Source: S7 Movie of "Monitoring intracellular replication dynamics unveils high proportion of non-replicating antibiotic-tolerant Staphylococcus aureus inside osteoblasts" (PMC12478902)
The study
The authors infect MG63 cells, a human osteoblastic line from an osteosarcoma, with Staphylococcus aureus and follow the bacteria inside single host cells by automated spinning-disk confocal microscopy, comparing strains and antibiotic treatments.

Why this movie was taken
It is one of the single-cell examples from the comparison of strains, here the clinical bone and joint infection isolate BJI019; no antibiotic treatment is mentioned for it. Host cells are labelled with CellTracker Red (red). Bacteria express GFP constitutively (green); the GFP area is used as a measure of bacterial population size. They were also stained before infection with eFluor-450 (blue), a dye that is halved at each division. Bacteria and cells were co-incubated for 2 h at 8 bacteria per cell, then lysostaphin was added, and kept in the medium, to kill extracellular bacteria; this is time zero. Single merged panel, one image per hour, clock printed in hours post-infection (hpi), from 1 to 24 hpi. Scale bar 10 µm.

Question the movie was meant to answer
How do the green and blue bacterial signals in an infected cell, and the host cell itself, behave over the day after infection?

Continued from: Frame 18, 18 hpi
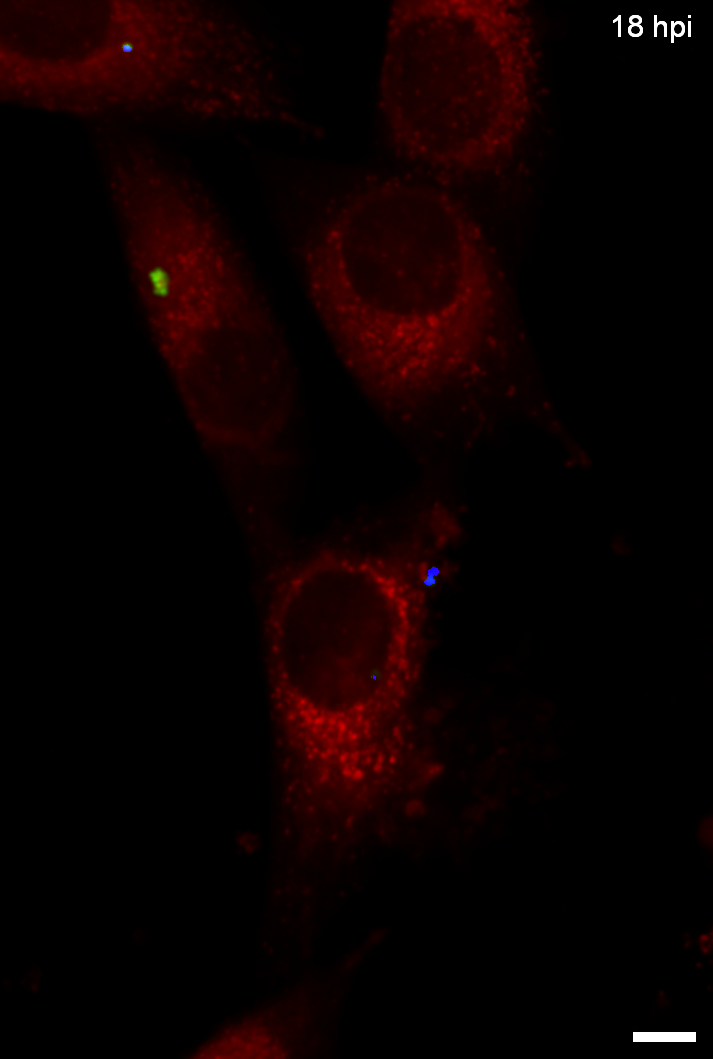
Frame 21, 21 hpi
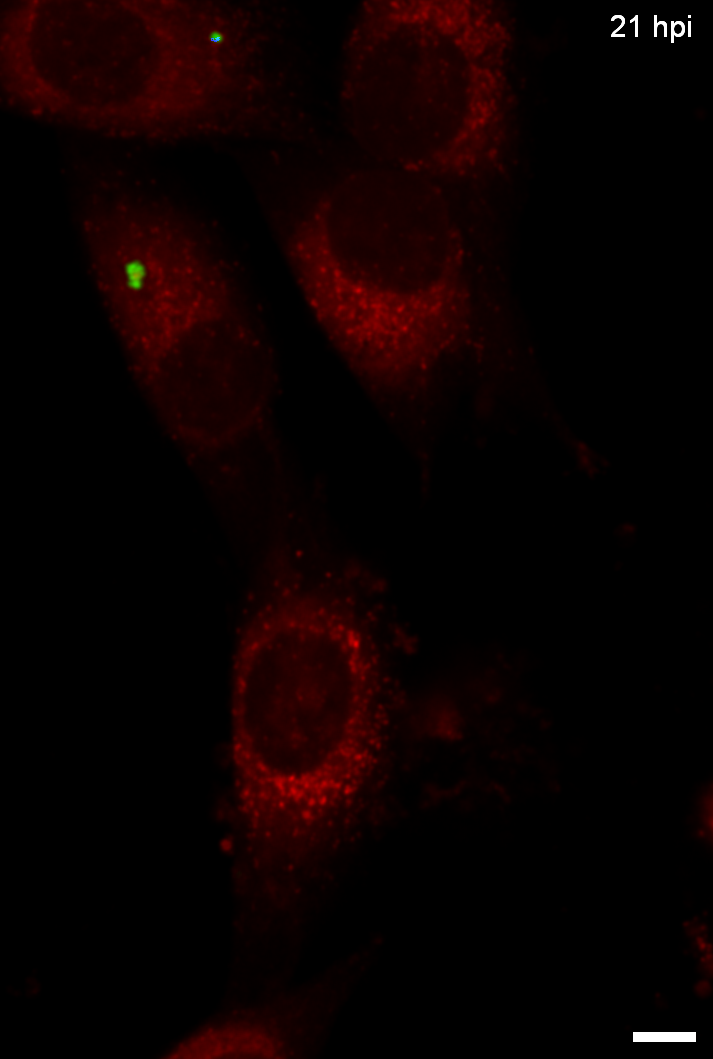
The small bacterial population in the elongated osteoblast has stalled: its compact, GFP-bright group keeps nearly the same area for three hours, still about eight cocci, and changes mainly in outline. The slow phase before the second burst included some growth, so this looks more like a pause. A restrictive vacuole, nutrient limitation, or division balanced by killing could explain it. The host stays spread with an intact nucleus, again fitting death to load rather than to infection alone.

In the uppermost osteoblast, the long-dormant bacterium may be reactivating. Its GFP brightens while the area showing eFluor-450 halves at 20 hpi, and by 21 hpi its GFP outline has grown to about 2.5 µm around a small dye patch, recalling the earlier perinuclear group. No daughters are resolved, and refocusing could alter the balance.

The dye-positive, weakly GFP-positive clump at the adjoining cell's edge vanishes between 19 and 20 hpi without a GFP-bright population replacing it. It was probably shed or moved out of focus, since dilution by growth would leave GFP-positive daughters.

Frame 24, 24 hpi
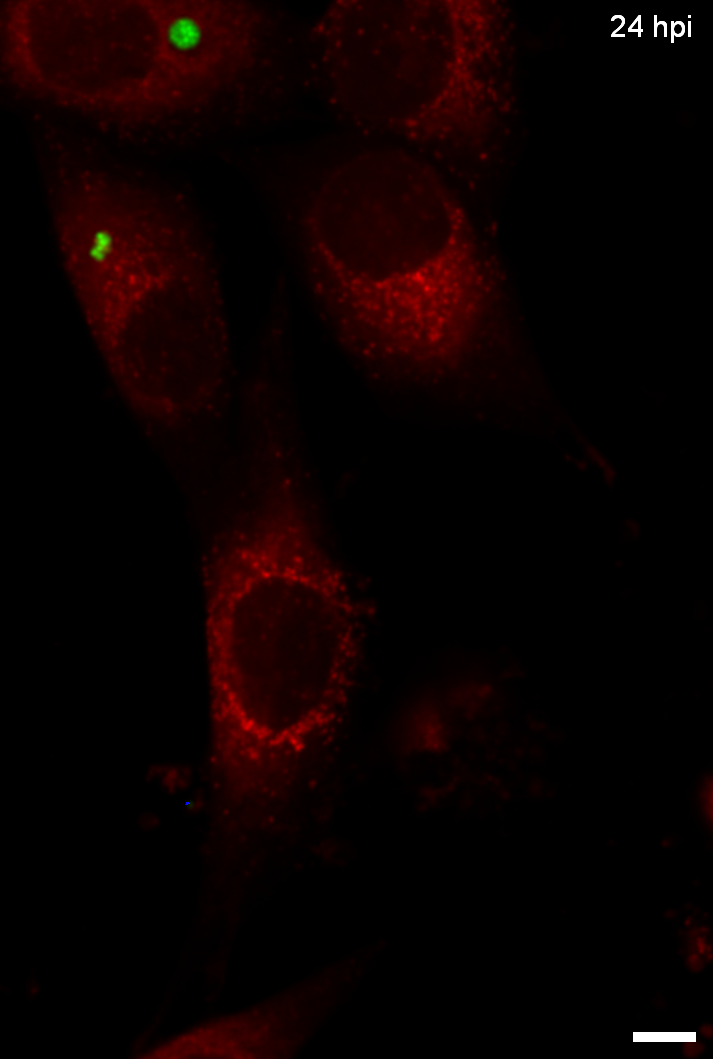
The long-dormant bacterium in the uppermost osteoblast was indeed waking at 21 hpi, and it now founds a third burst. Its eFluor-450 falls below detection by 22 hpi as a few GFP-positive cocci appear, and they become a compact ball about 3.5 µm wide at 23 hpi and 5 µm at 24 hpi. The ball's projected area roughly doubles each hour, and since cocci also stack in depth, their number probably rises faster. Its smooth, round outline could mean a confining vacuole membrane, though tightly attached daughters could look the same. The host is still spread with a clear nucleus, as both earlier victims were just before collapse, but the movie ends before its fate is known.

The elongated osteoblast's group remains at about eight cocci, so its pause has lasted roughly six hours and its host survives. A dye-only speck among debris beside the adjoining cell fits a bacterial remnant whose dye outlasted its GFP.

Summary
MG63 osteoblasts take up few *S. aureus*, and lysostaphin outside should make each living host both shelter and trap. Within these hosts, bacteria begin dividing at very different times. In one heavily loaded cell, a dye-poor group multiplied from 1 to 3 hpi, reaching about thirty cocci; the host collapsed by 4 hpi, and the GFP mass was gone by 5 hpi. In a second host, a GFP-bright pair grew slowly from about 10 hpi, then reached about thirty cocci by 15 hpi; that host collapsed at 16 hpi, and its bacteria faded to haze and debris by 17–18 hpi. Toxin-driven death, then membrane rupture admitting lysostaphin, probably explains this sequence. Two single cocci stayed apparently inactive for many hours. One formed a tetrad by 16 hpi and paused at about eight; the other woke around 20–22 hpi and formed a 5 µm ball by 24 hpi. Both of these hosts stayed spread.

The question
The movie answers this partly. eFluor-450 persists in bacteria that remain single or paired (6, 13 hpi) and falls below detection where GFP area expands (16, 24 hpi), as expected if division dilutes it. GFP area does not simply rise: it grows in bursts, stalls, or is lost after host death (4–5, 16–18 hpi). Hosts with low loads stay spread and migrate, whereas two with expanding loads collapsed. It cannot show the stepwise halving, because the dye is displayed only as above or below a cut-off, images are hourly and focus varies. Nor can it show whether dye-only spots are alive. With a few cells and one strain, it also cannot show how typical BJI019 is.

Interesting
1. Both hosts collapsed within an hour of holding about thirty cocci (about 75 and 45 µm² of GFP), which suggests that load or toxin concentration matters. It is not a fixed threshold for all infections: in two HG001 movies of the same study, hosts were still spread with roughly 400 µm² of GFP. Strain, compartment or toxin output may set the limit. In other work on MG-63 cells, phenol-soluble modulins rather than alpha-toxin contribute to killing (PMC3653922). Moderately sure of the association here, not the cause; only two deaths were seen. Test with minute-scale imaging, a membrane-integrity dye, and *agr*, PSM or staphopain A mutants.

2. A dye-positive pair stayed a pair within micrometres of a burst, while another host's group paused at about eight. Compartment or bacterial state may control growth. Fairly sure of the difference, unsure of the reason. Test with LAMP1, galectin-3 or cytosolic-escape reporters and a growth-rate reporter.

3. Two single dye-positive cocci kept GFP without multiplying for about 14 and 20 hours, then divided; one lineage paused again and the other accelerated. In endothelial cells, time-lapse work also found lytic growth, transient growth and non-replicating persistence among single hosts (PMC5515828). Fairly sure of the waking, because dye loss and new cocci came together in both; what triggers it is unknown. Test by following many single dye-positive bacteria with reporters for acidity and membrane damage of their compartment.

